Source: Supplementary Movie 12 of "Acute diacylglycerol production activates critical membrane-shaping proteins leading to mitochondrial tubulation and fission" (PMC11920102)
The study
The authors ask how the lipid diacylglycerol (DAG) in the outer mitochondrial membrane affects proteins that shape or cut membranes, using live cells and purified proteins on artificial membranes. This movie is cell-free.

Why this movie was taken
A supported planar lipid bilayer (80% DOPC, 15% cardiolipin, 5% DAG, plus a trace of the red fluorescent lipid TR-DHPE) was incubated for 1 h with the N-BAR domain of human endophilin B1 tagged with mEGFP, untagged Drp1 (a fission GTPase) and GTP; excess protein was then washed off. The lipid dye was bleached with strong light in the region below the gray line, and the field was then followed by widefield microscopy. Left panel: membrane dye, inverted gray scale (darker means more dye). Right panel: EndoB1 N-BAR-mEGFP, green, marking the protein-coated membrane tubules. Drp1 is not visible. Each panel is 23.8 µm wide; 10 s between frames, 100 frames, no printed clock.

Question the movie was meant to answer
After bleaching, how does the lipid dye signal behave over time in the flat bilayer and in the protein-coated structures, on either side of the line?

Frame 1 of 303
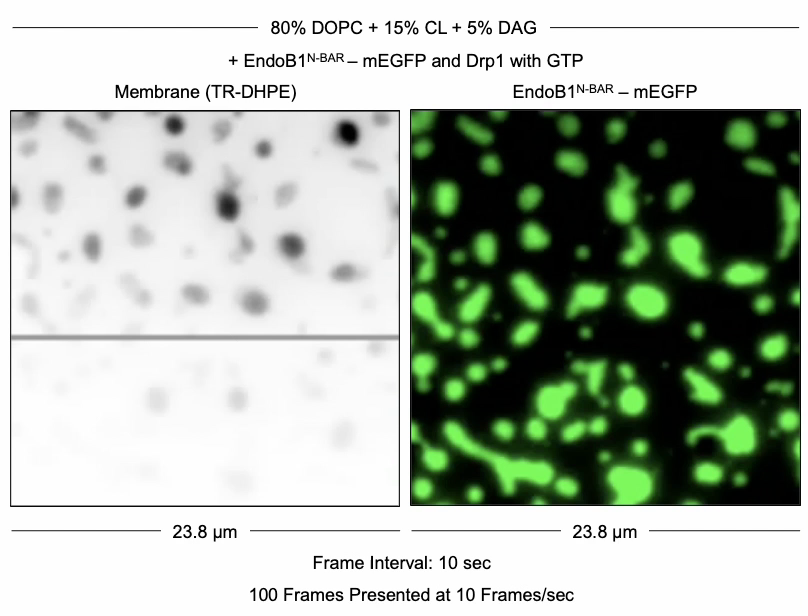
The system is a flat, fluid bilayer from which the endophilin B1 N-BAR domain has built protein-coated membrane structures. N-BAR dimers are curved, positively charged scaffolds that bind anionic lipids such as cardiolipin and, in other work, insert amphipathic helices and bend membrane into tubules. DAG, with its small headgroup, probably loosens lipid packing and eases this. Drp1 assembles on curved membrane and uses GTP hydrolysis to constrict it. Here it is unseen, so any action must be inferred.

The bleach tests connectivity. Lipids should diffuse across the flat bilayer within tens of seconds to minutes. A structure still joined to the bilayer should exchange dye with it: bleached ones refill, unbleached ones dim. A severed structure should keep whatever dye it had, even as the surrounding bilayer changes.

At this starting point, the membrane beyond the line retains dye, in the flat sheet and more strongly in compact bodies and short tubules. Below the line, bilayer and structures are nearly dye-free, with only faint residues. EndoB1 still coats bodies and branched tubules there, so the bleach removed fluorescence, not the structures. Several coated structures just above the line are already pale, possibly from stray bleaching light or early exchange; one frame cannot distinguish these.

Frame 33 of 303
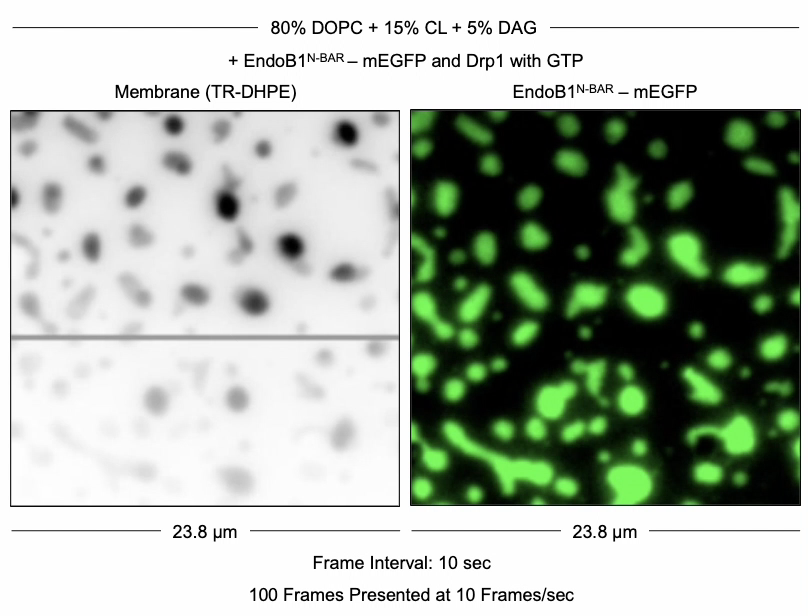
The bleached membrane is being resupplied with dye by lateral lipid diffusion, and many EndoB1-coated structures are refilling with it. Over about 100 s, the round bodies below the line become steadily clearer, and faint branched tubules emerge further into the bleached zone. The flat bilayer there gains only a slight haze, strongest near the line. The coated structures probably look darker because they stack more membrane per area.

Recovery this gradual is hard to explain unless the refilling structures are still continuous with the bilayer, so those, at least, have not been cut free. Structures deep in the zone are still very pale, but that may only mean dye has yet to reach them.

Coated bodies just above the line also gain dye rather than dimming, so their initial paleness probably reflected partial bleaching or depletion near the edge, now being reversed. The EndoB1 coat keeps its shape and brightness, so lipids are exchanging through a stable scaffold, with no visible fission.

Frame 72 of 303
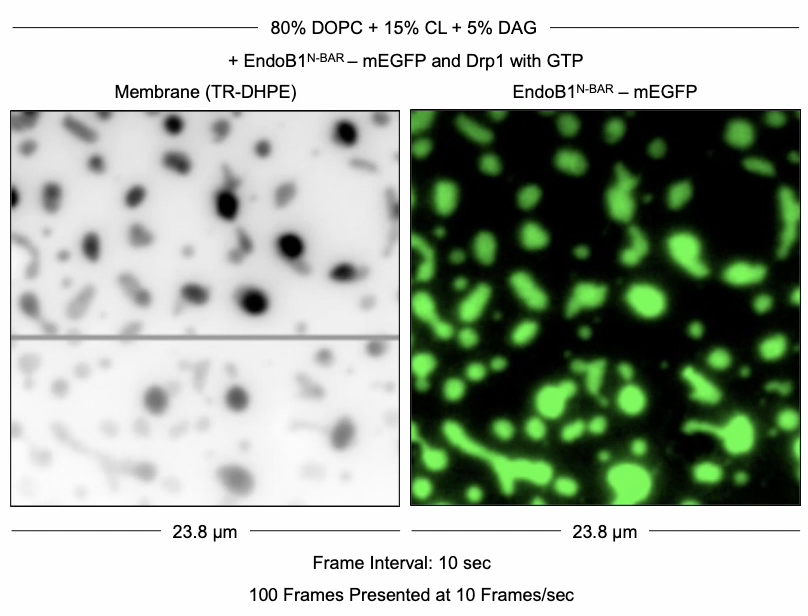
Dye-carrying lipids keep spreading into the bleached membrane and have now reached its deeper parts. Over about 130 s the large round bodies below the line continue to gain dye, and the long branched tubule and many small bodies deep in the zone become visible. This supports the earlier guess that much of their paleness was delay rather than severing. The sheet around them also nearly doubles its dye, so supply through a broad bleached sheet probably sets the pace; narrow necks or the protein coat could slow entry further.

Beyond the line, coated structures also gain dye, not only those beside it, and so does the sheet between them. That half was therefore partly depleted as well, probably by stray bleaching light or by loss of dye to the bleached side, and is being replenished from membrane outside the field.

The EndoB1 coat persists, but one thin tubule deep in the zone swings from a hook to a straighter shape within about one 10 s step, while still joined to its body. Some coated tubules are therefore flexible, and I see no scission.

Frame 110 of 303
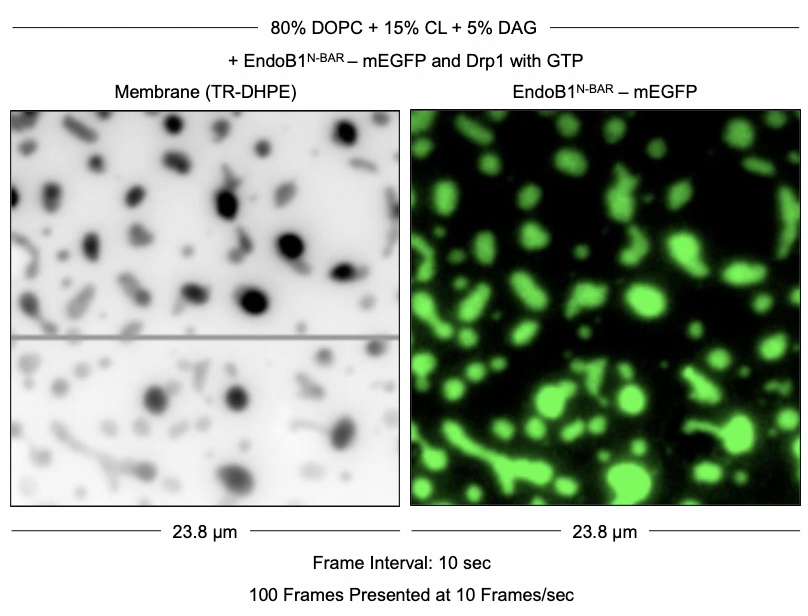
Dye keeps diffusing into the bleached membrane over roughly another two minutes, and the EndoB1-coated structures go on filling in step with the sheet around them. The large round bodies gain most in absolute terms, but in proportion the branched tubule and small bodies gain as much: each kind adds roughly a third to a half, and so does the sheet. Distance from the line does not decide how dark a structure looks, because some small bodies near it stay paler than large ones farther away.

This matched filling suggests that lipid passes between sheet and coated structures faster than the sheet itself is resupplied. The differences in darkness then probably reflect how much membrane each structure stacks or folds into the same area, rather than how open its neck is.

The flat bilayer below the line still carries only about half the signal of that above, so slow supply across a broad bleached area remains the likely brake. Beyond the line, sheet and structures also gain dye. The EndoB1 coat and tubule shapes are essentially unchanged, and steady filling without visible scission favours continuity for large and small structures alike.

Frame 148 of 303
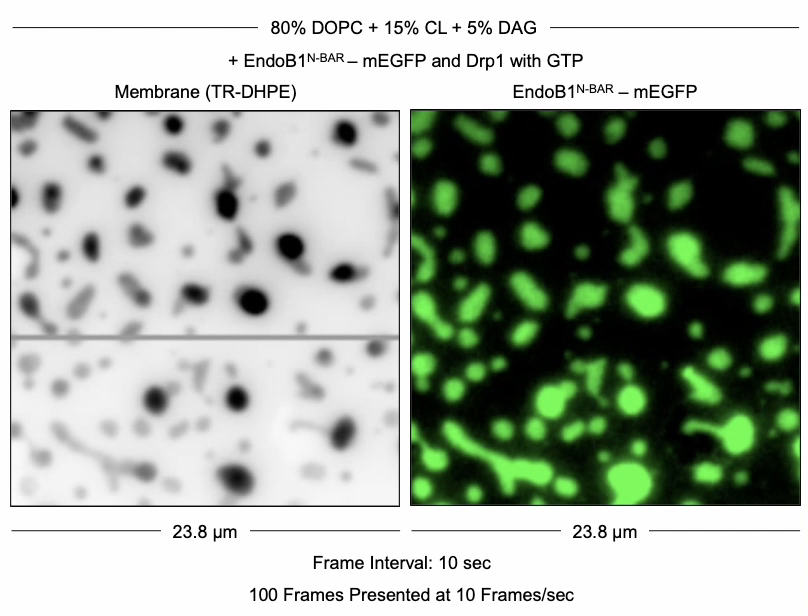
Lipid exchange continues through the EndoB1 coat, and coated structures of every size are still filling together. Over roughly another two minutes the large round bodies, the long branched tubule, the small bodies and the sheet around them each gain about a quarter more dye. The large bodies change most to the eye only because they start darker.

A shared fractional pace is what lipids in rapid exchange with a slowly refilling sheet should show. Structures with narrow or closed necks would fall behind the sheet, and none does so clearly. Large bodies therefore need not be filling through tighter connections; they probably just hold more membrane. The small bodies stand well above the sheet, so haze from the bilayer beneath cannot account for their gain. This argues against complete severing, but does not show that Drp1 is inactive.

Beyond the line, coated bodies and sheet also continue to gain dye, except where bodies are already at the display limit. Coat shapes hold, including the hinged tubule, and no scission is visible.

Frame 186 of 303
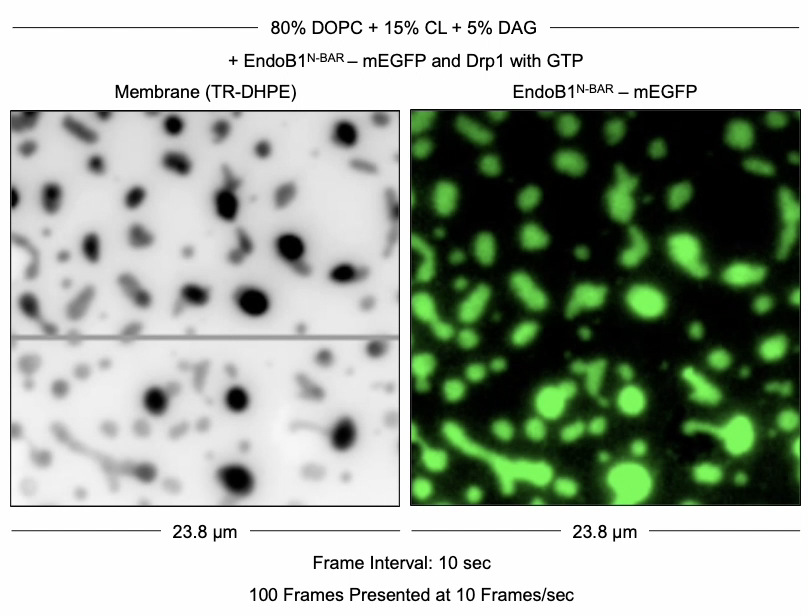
Dye-carrying lipids are still entering EndoB1-coated structures throughout the bleached zone about two minutes on. The large bodies, including the two deepest, now reach the display limit, so any further gain in them will be hidden. Their approach is smooth, without a jump, as expected for diffusion through persistent connections rather than sudden fusion or rupture.

The branched tubule and small bodies also gain, by roughly a sixth, and the sheet by about the same fraction. They look static only beside the much darker large bodies. Their steady match to the sheet suggests that they are in balance with it, so a dense coat or constricted neck is not holding them back on this timescale. In other work, a scaffold of the related endophilin A2 on a thin pulled tube almost stopped lipid exchange over 90 s [PMC5576516]; the coat here evidently leaves lipids much freer, perhaps because it is looser or the tubules are wider.

Beyond the line, unsaturated structures keep gaining. The scaffold, including the hinged tubule, holds its shape, with no visible scission.

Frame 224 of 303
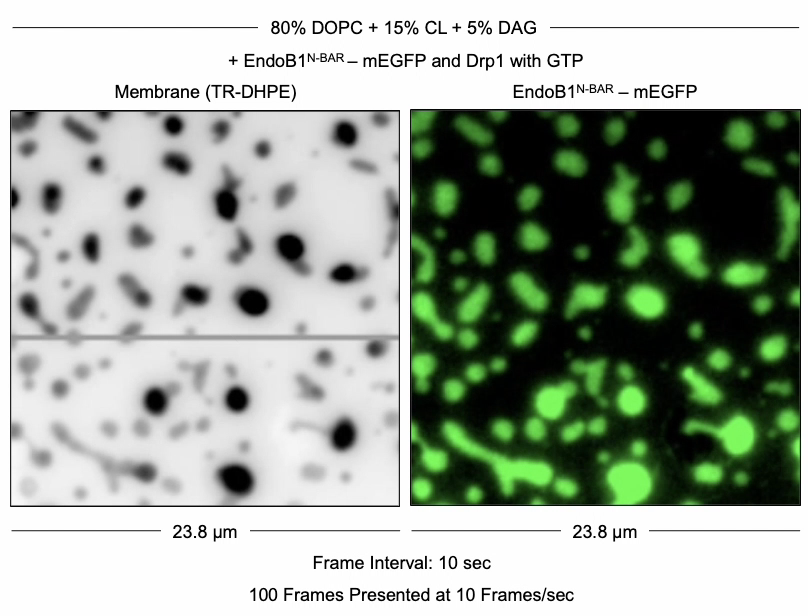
Dye entry is slowing but has not stopped. Over these two minutes the branched tubule, the small bodies and the sheet in the bleached zone each gain roughly a tenth. The large EndoB1-coated bodies seem fixed only because they are at the display limit.

Bleached structures stay paler than unbleached ones across the line, but the two flat bilayers differ by about the same factor. The pale structures therefore hold about as much dye as their own surrounding sheet allows, and no severed neck is needed to explain them. If Drp1 had cut them free before imaging, they should have stayed near their starting level instead of following the sheet.

mEGFP remains brighter on the bleached side although much dye has returned, and the coat has dimmed somewhat on both sides. Relief from energy transfer to bleached Texas Red is thus an unlikely full explanation; uneven coating or illumination is as plausible. The coat holds its shape, with no visible scission.

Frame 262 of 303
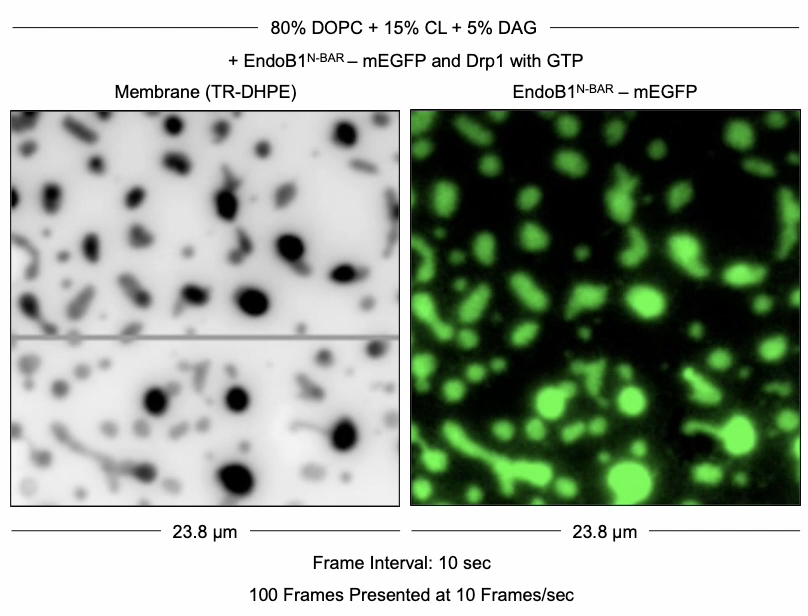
The system is approaching a steady state: over these two minutes the branched tubule and small bodies in the bleached zone gain only about a twentieth, and the sheet changes little more. A slight softening of focus lowers the sharp peaks and spreads their light, so it exaggerates how flat the structures look. The large bodies remain at the display limit and cannot report.

About fourteen minutes after the start, pale structures still sit beside well-filled ones, but this contrast has been nearly constant since the first few minutes, and both kinds rose with the sheet. It therefore most likely reflects how much membrane each structure holds, not two populations of joined and severed structures. Photodamage that immobilised lipids is likewise unnecessary, since dye has continued to enter the pale ones.

The flat bilayer below the line still carries less dye than that above, mainly away from the line, so mixing is incomplete. The hinged tubule remains attached to its body, and no scission is visible.

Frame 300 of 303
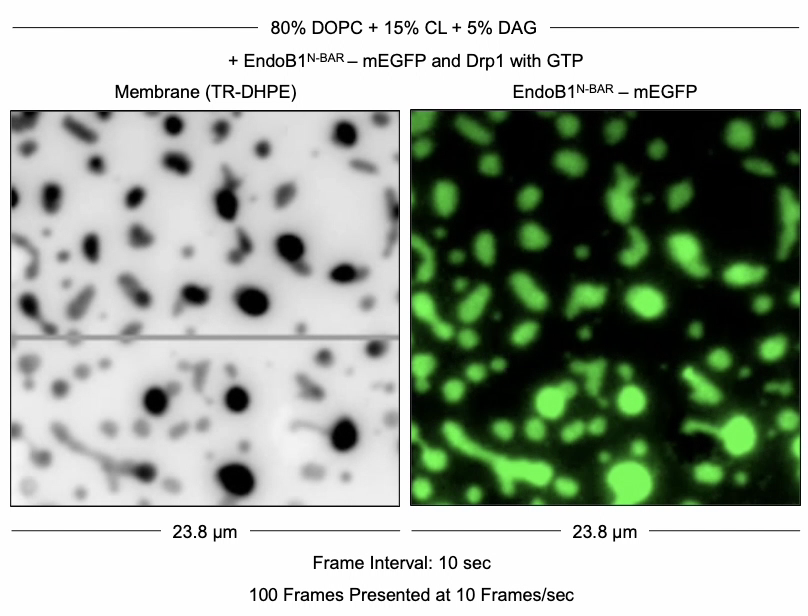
The flat membrane is close to a plateau: over the last two minutes the bleached sheet scarcely gains dye. The pale structures nevertheless darken by about a tenth, and unsaturated structures beyond the line do so by nearly as much. The image also sharpens, so part of this shared rise is refocusing rather than new lipid.

About sixteen minutes in, the sheet near the line matches on its two sides, but the deeper bleached sheet remains paler than the far unbleached sheet, so lipids have mixed widely but not completely. Relative to their own sheet, coated structures on the two sides now stand out to a similar degree. That is the result expected if the small bodies and the branched tubule, as well as the large bodies, are open to the bilayer.

The movie therefore gives no positive sign that Drp1 severed the coated structures. It does not show that Drp1 is inactive, since a cut that left other connections, or one that resealed, would go unseen. The EndoB1 coats keep their shapes.

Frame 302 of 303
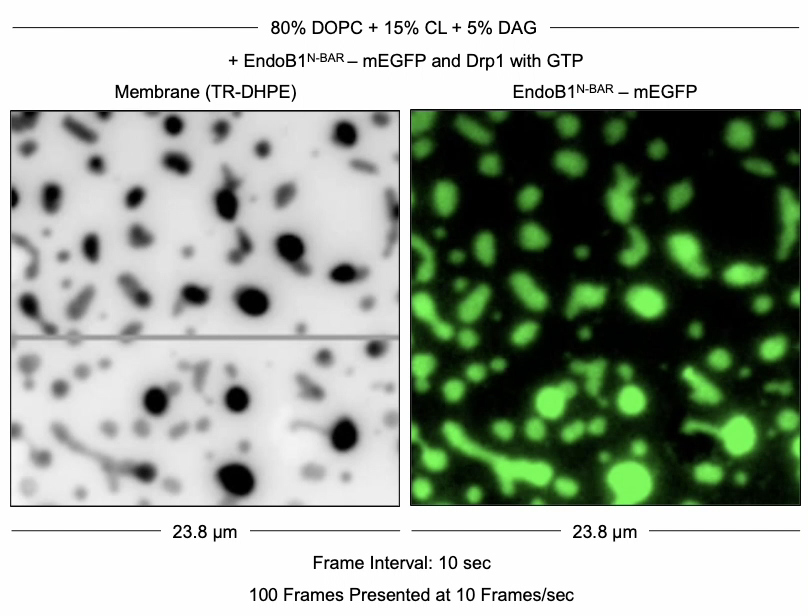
The membrane system does not visibly change over these last few seconds, less than one recorded time step or about one. Dye content is steady in the sheet and in all coated structures, and the EndoB1 coats hold their shapes with no scission.

One refinement: the branched tubule is not uniform. Its thick end carries more dye than its long arm, although EndoB1 coats both. Both parts gained dye together over the movie, so a constriction or cut between them is not needed; the thick end probably holds more membrane.

Overall, the bleached sheet and the coated structures on it have refilled together, each structure keeping a fairly steady ratio to the sheet around it. That fits a population still connected to the bilayer, in which lipids move under the EndoB1 coat freely enough to keep pace with the sheet.

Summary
EndoB1 N-BAR binds the cardiolipin- and DAG-containing bilayer, and its coat marks round bodies and tubules that were already present at the start. Bleaching left these structures in place but almost dye-free below the line. Dye-carrying lipids then diffused in laterally. By about 4 min (frame 72) the flat sheet had gained dye, the large bodies were refilling, and small bodies and the branched tubule had appeared. The bleached sheet and its structures reached half of their total gain together, at about 6 min. By about 10 min (frame 186) the large bodies were at the display limit, while the tubule and small bodies kept filling more and more slowly. By about 14 min (frame 262) the sheet was near a plateau; a later small rise in structures on both sides partly reflects refocusing. Sheet and structures beyond the line also gained dye, so that half was partly depleted and was resupplied from outside the field. The coats mostly held their shape, and no scission was visible.

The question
Largely answered. The flat bilayer below the line recovered gradually, matching the other side beside the line but staying paler deeper in. Every coated structure that could be followed there gained dye, and each kept a roughly constant ratio to its surrounding sheet from about 4 min, until the large bodies saturated. Haze from the bilayer beneath cannot give this, because the structures stand severalfold above it. Beyond the line, unsaturated structures rose with their sheet, and their contrast with it ended similar to that below. Bulk lipid therefore still exchanges between the sheet and the coated structures after incubation with Drp1 and GTP, and no separate severed population is evident. In the paper's matching movie with EndoB1 and no Drp1 (Supplementary Movie 10), bleached structures also refill in step with the sheet, which argues against a large effect of Drp1 here. Drp1 is unseen, so its activity is not tested, and isolated cuts in small or multiply connected structures could be missed.

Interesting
1. Lipids move through these coats, whereas a scaffold of the related endophilin A2 on a pulled tube almost stopped lipid exchange for 90 s [PMC5576516]. The EndoB1 coat may be looser or its tubules wider. Dye and EndoB1 are also not proportional: round bodies look much darker than the branched tubule's long arm (frame 302), though both filled at a similar pace. Stacked membrane is the likely cause, but saturation limits the comparison. Electron tomography, and bleaching single tubules with and without Drp1 or GTP, would help. I am confident of the exchange, less so of its structural reason.

2. One tubule swung from a hook to a straighter form within about one 10 s step, between frames 40 and 42, while attached to its body. A patch beside it stays unusually low in dye and in EndoB1 haze. It may be a hole left as membrane was drawn up; gaps open beside growing tubules in the paper's Supplementary Movie 11. I am confident of the movement, moderately so of the hole. Atomic force microscopy or a second bilayer dye could test it.

3. EndoB1-mEGFP looks brighter on the bleached side (frame 1), and this difference does not fade as dye returns; the coat dims somewhat on both sides. Relief from quenching by Texas Red is therefore not well supported, and uneven coating or illumination is at least as likely, though saturation limits the measure. My confidence is low. Pre-bleach images and mEGFP lifetime measurements would decide.

